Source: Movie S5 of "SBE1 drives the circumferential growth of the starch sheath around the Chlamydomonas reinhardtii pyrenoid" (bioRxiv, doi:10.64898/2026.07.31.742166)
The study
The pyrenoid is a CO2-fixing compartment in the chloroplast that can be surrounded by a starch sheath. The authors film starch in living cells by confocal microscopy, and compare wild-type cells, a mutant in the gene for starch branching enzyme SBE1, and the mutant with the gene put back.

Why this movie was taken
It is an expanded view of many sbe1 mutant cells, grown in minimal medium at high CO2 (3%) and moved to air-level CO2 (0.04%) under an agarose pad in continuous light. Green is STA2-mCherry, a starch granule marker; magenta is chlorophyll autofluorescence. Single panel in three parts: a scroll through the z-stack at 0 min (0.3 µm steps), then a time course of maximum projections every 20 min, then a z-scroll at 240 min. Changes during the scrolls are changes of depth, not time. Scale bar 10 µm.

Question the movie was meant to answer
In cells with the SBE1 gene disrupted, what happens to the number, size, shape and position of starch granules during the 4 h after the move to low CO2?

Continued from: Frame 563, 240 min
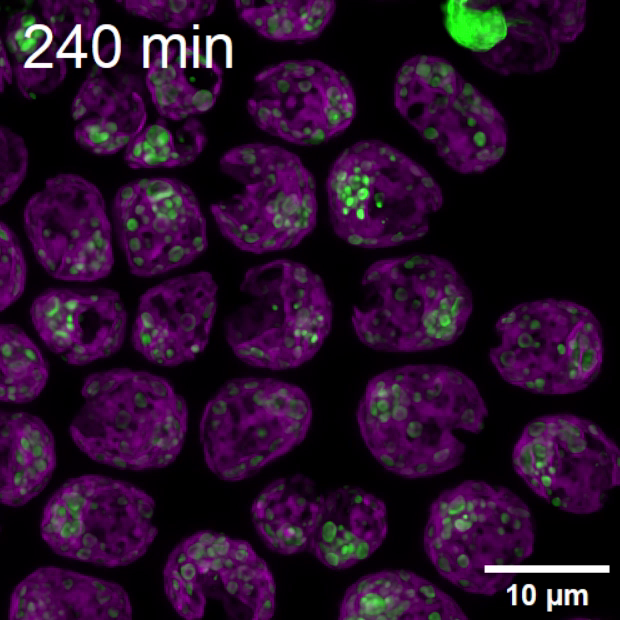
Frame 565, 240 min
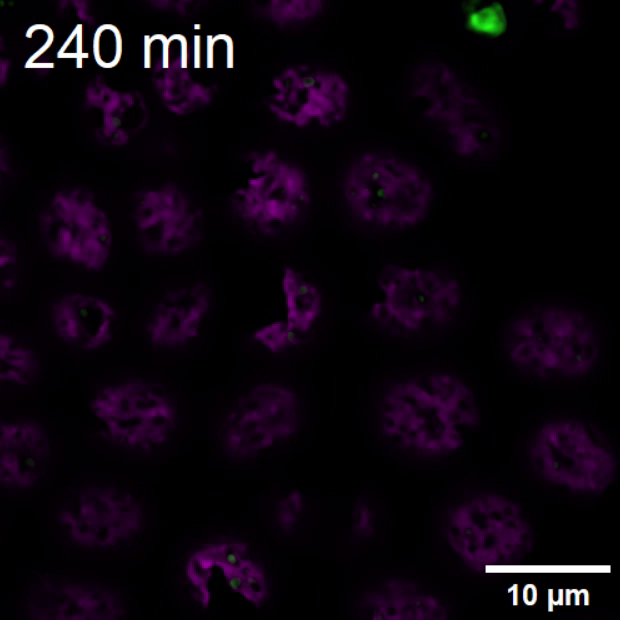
The mutants' starch has not been lost: the clock still reads 240 min, and the view has switched from the projection to one optical section near the cells' surface. As in the baseline, STA2-marked granules are few here because the clusters at the probable pyrenoid side lie at other depths.

The section does clarify chloroplast shape. In the C-shaped cell, chlorophyll ends sharply at the opening, so the lobe is truly absent at this level and the dim chlorophyll seen across it in the projection must lie at another depth. In the cell near the left edge, the chlorophyll-free gap reaches this shallow plane, which favours the cup's opening or interior over a buried pyrenoid.

Most gaps in the thylakoid mesh show no STA2 signal, much as at 0 min, so an empty gap need not mean starch was broken down. Deeper sections must show whether starch encloses the pyrenoid.

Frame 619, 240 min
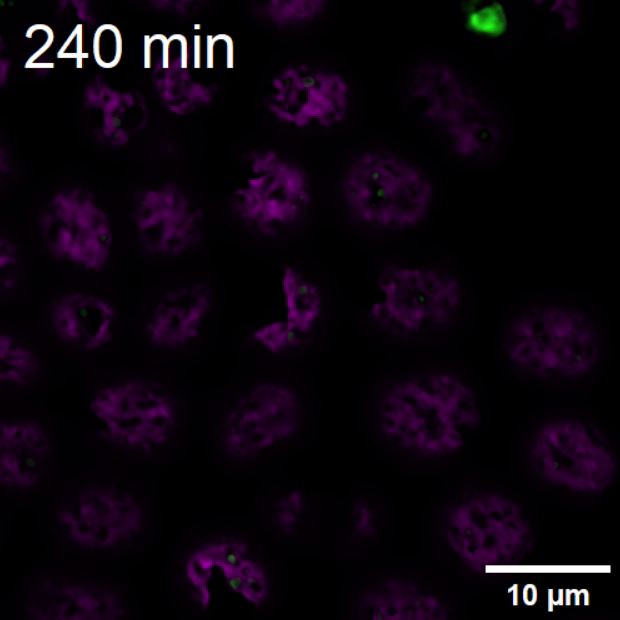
The mutants' starch has not changed: the clock still reads 240 min and the same near-surface section is held, so the unchanged granules and chloroplast outlines say nothing about stability.

The held section does sharpen two readings. The abnormal cell's STA2-channel signal fills a compact body several micrometres across with almost no chlorophyll around it, at a depth where its neighbours show only small, faint granules. That fits a collapsed, dead cell with dispersed marker or autofluorescence better than an enormous starch grain. In the cell near the left edge, one small STA2-channel spot sits at the rim of the chlorophyll-free gap. It could be a stromal granule at the chloroplast's inner edge or one of the bodies suspected to lie in the cytosol, so it should not count as starch beside a pyrenoid. Whether grains enclose the pyrenoid still depends on deeper sections.

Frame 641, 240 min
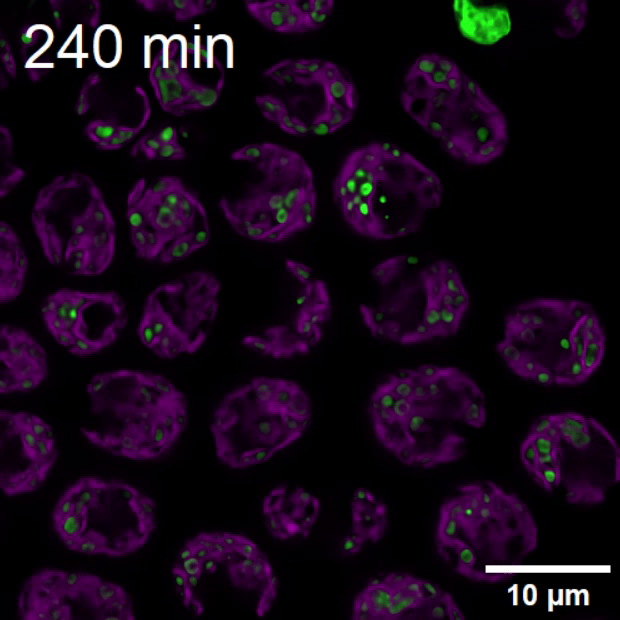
The mutants' starch has not increased: the clock still reads 240 min, and the section has moved from the near surface to mid-cell, where the thick chloroplast bases come into view. In a mid-field cell, about six bright STA2-marked grains crowd the thick side of the cup, opposite its thin wall. They remain separate, several with STA2-rich rims, and leave chlorophyll between them, so there is no continuous sheath at this depth. In the right-hand cell, the elongated profiles are narrow, rimmed grains about 2 µm long, aligned along thylakoids. These could be flattened grains or short plates, perhaps beside the pyrenoid, which is unlabelled.

Small grains also sit in the thin lobes of several cups, so any stromal starch breakdown was at most partial. In the mid-field cell, two compact spots lie inside the chlorophyll-free interior, supporting the idea that such bodies are cytosolic rather than starch. The C-shaped cell's lobe is still missing at this level.

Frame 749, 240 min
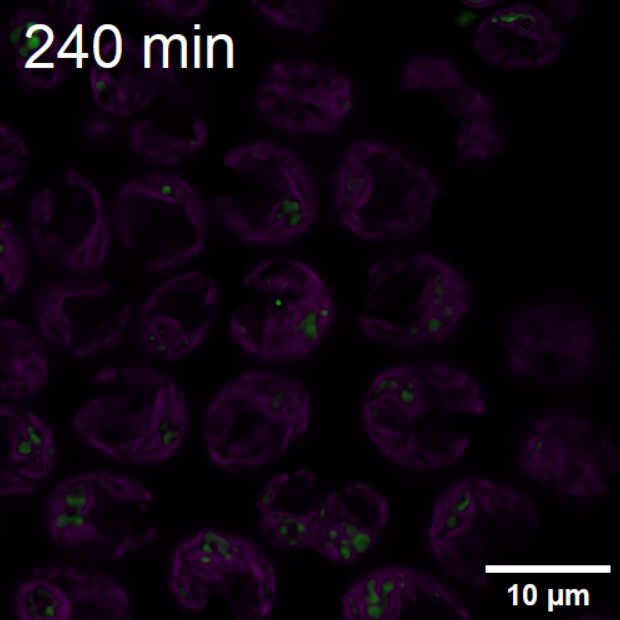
The mutants have starch around the probable pyrenoid in many cells, but it is built as a thick, lobed shell of chunky grains, and the space it encloses has grown since CO2 fell. The clock still reads 240 min, so the scan itself shows depth: it has crossed the chloroplast bases, reached the far side and started back, with signals dimmed by depth. In the notched cell above the C-shaped one, a cluster of rimmed grains gives way to a nearly closed STA2 ring around a dark, chlorophyll-poor centre, then to a filled, lobed patch. That sequence fits a shell cut through its middle and then its cap.

My emphasis on separate grains was too strong, since many now abut. In cells whose bases can be matched with the 0 min scan, many of the same grains are recognisable, but the dark centre has widened from about 0.9 to 1.3 µm and gaps in several rings have narrowed. The pyrenoid probably enlarged or rounded up while grains grew and met around it, though no Rubisco marker shows this.

In the left neighbour, the outsized rimmed granule present at 0 min now abuts a ring of grains around a dark centre. The bright bar between them is probably the granule's STA2-rich face against the pyrenoid. The C-shaped cell's lobe is present deeper, so its cup mainly opens toward the near surface.

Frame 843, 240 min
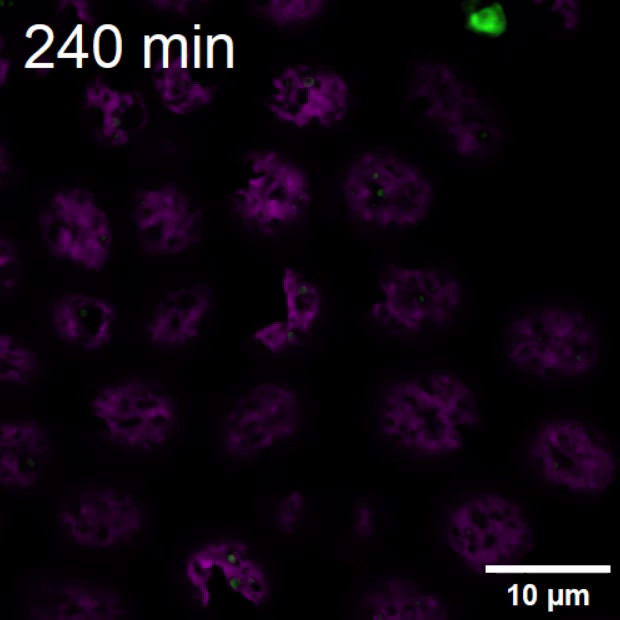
The mutants' starch has not disappeared: the clock still reads 240 min, and the scan has come back through the chloroplast bases to the near surface, where grains are sparse as at 0 min. On the way, many cells show starch around a dark, probable pyrenoid, but its outline is knobbly, built from thick, rounded or oval grains that touch in some places and leave gaps in others. This suggests that without SBE1 cells can still place starch there but shape it poorly into thin, fitted plates. In companion movies, many wild-type cells and some rescued cells have smoother, closed rings at this time.

In the cell left of the notched one, the bar crosses at several depths, so it is more likely a wall of starch, probably the face of the outsized granule, than a thin rod.

Nearer the surface, just below the sparse layer, numerous rimmed granules still dot the stroma of most cells, so stromal starch has largely persisted. Low CO2 therefore changed how the existing grains fit together: the bead-like rings of 0 min have become fuller shells around wider centres, without becoming a smooth sheath.

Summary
In each Chlamydomonas cell, the cup-shaped chloroplast stores starch in the stroma and around the pyrenoid, the Rubisco compartment at its base. Other work shows that low CO2 induces the CO2-concentrating mechanism and a starch sheath of curved plates.

At 0 min, sbe1 mutants already hold many STA2-marked granules, often about 20 or more distinguishable per cell. Most are rounded and about 1 µm or less, spread through the stroma and crowded near the base, sometimes as a bead-like ring around a probable pyrenoid.

During the first 80 min the chloroplasts enlarge by about 13% in projected area and summed STA2 signal rises by about 16%. Area then levels off, and STA2 signal falls back to or below its starting level in most cells by 240 min, through marker fading or some starch loss. Many granules can be followed throughout, with no broad wave of new ones. Chlorophyll becomes smoother from about 120 min, and cup openings appear in some cells by 60 to 80 min and in others from 160 to 240 min.

At 240 min, sections show knobbly shells of thick, often touching grains around many probable pyrenoids, with stromal granules persisting. In matched cells the dark centre has widened since 0 min, from about 0.9 to 1.3 µm where rings are clear at both times. One abnormal cell, probably dying, should be excluded.

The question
Without a functional SBE1 gene, granule number shows no large change: isolated cells keep roughly 20 distinguishable granules in projection at 0 and 240 min, though overlap hides some. Most granules stay small, a few are about 2 µm, and those near the pyrenoid probably grow modestly until many touch. Shape remains mainly rounded or oval; bars and curved profiles are present at 0 min too, and become clearer in one cell by about 120 to 140 min. Granules stay both in the stroma and near the pyrenoid. Rings of chunky grains become fuller around a wider centre, but remain uneven rather than smooth sheaths. In the companion movies, many wild-type cells have smooth closed rings and far fewer stromal granules by 240 min. Some cells with SBE1 put back also have smooth rings, while others remain granular with stromal starch. The ring shape therefore fits a need for SBE1 in spreading starch around the pyrenoid. Stromal starch retention is less clearly tied to SBE1. The pyrenoid itself is unmarked here.

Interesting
1. The dark, chlorophyll-poor centre inside the starch ring widens in all nine cells matched between the two scans, although two had poorly closed rings at 0 min. The pyrenoid may grow or round up at low CO2, with grains moving outward around it; rotation or a different cutting plane could exaggerate this. I am fairly confident that the enclosed space grows, but not of the cause. Image a Rubisco marker with STA2 in the same cells.

2. Chloroplast cups open or notch, mostly with the basal starch clusters in place, although in the C-shaped cell the cluster also moved, so that cell probably turned. Lobes may retract during acclimation or growth, or agarose pressure or illumination may reshape them. Wild-type and rescued cups also show openings, so this need not depend on SBE1. Compare cells kept at high CO2 and unilluminated cells, with an envelope marker.

3. Many granules have STA2-rich rims and dim cores. STA2 may stay near the surface, or dense starch may exclude it or quench mCherry. The rims are clear, their meaning only moderately so. Electron microscopy with immunogold against STA2, plus a second starch label and FRAP, could separate these.

4. Small STA2-channel spots move within chlorophyll-free interiors, and some persist at 240 min. They could be autofluorescent cytosolic bodies, vacuoles or marker undergoing degradation. I am fairly confident that some are not chloroplast starch, but not of their identity. Image untagged cells, and co-label vacuoles or acidic compartments.

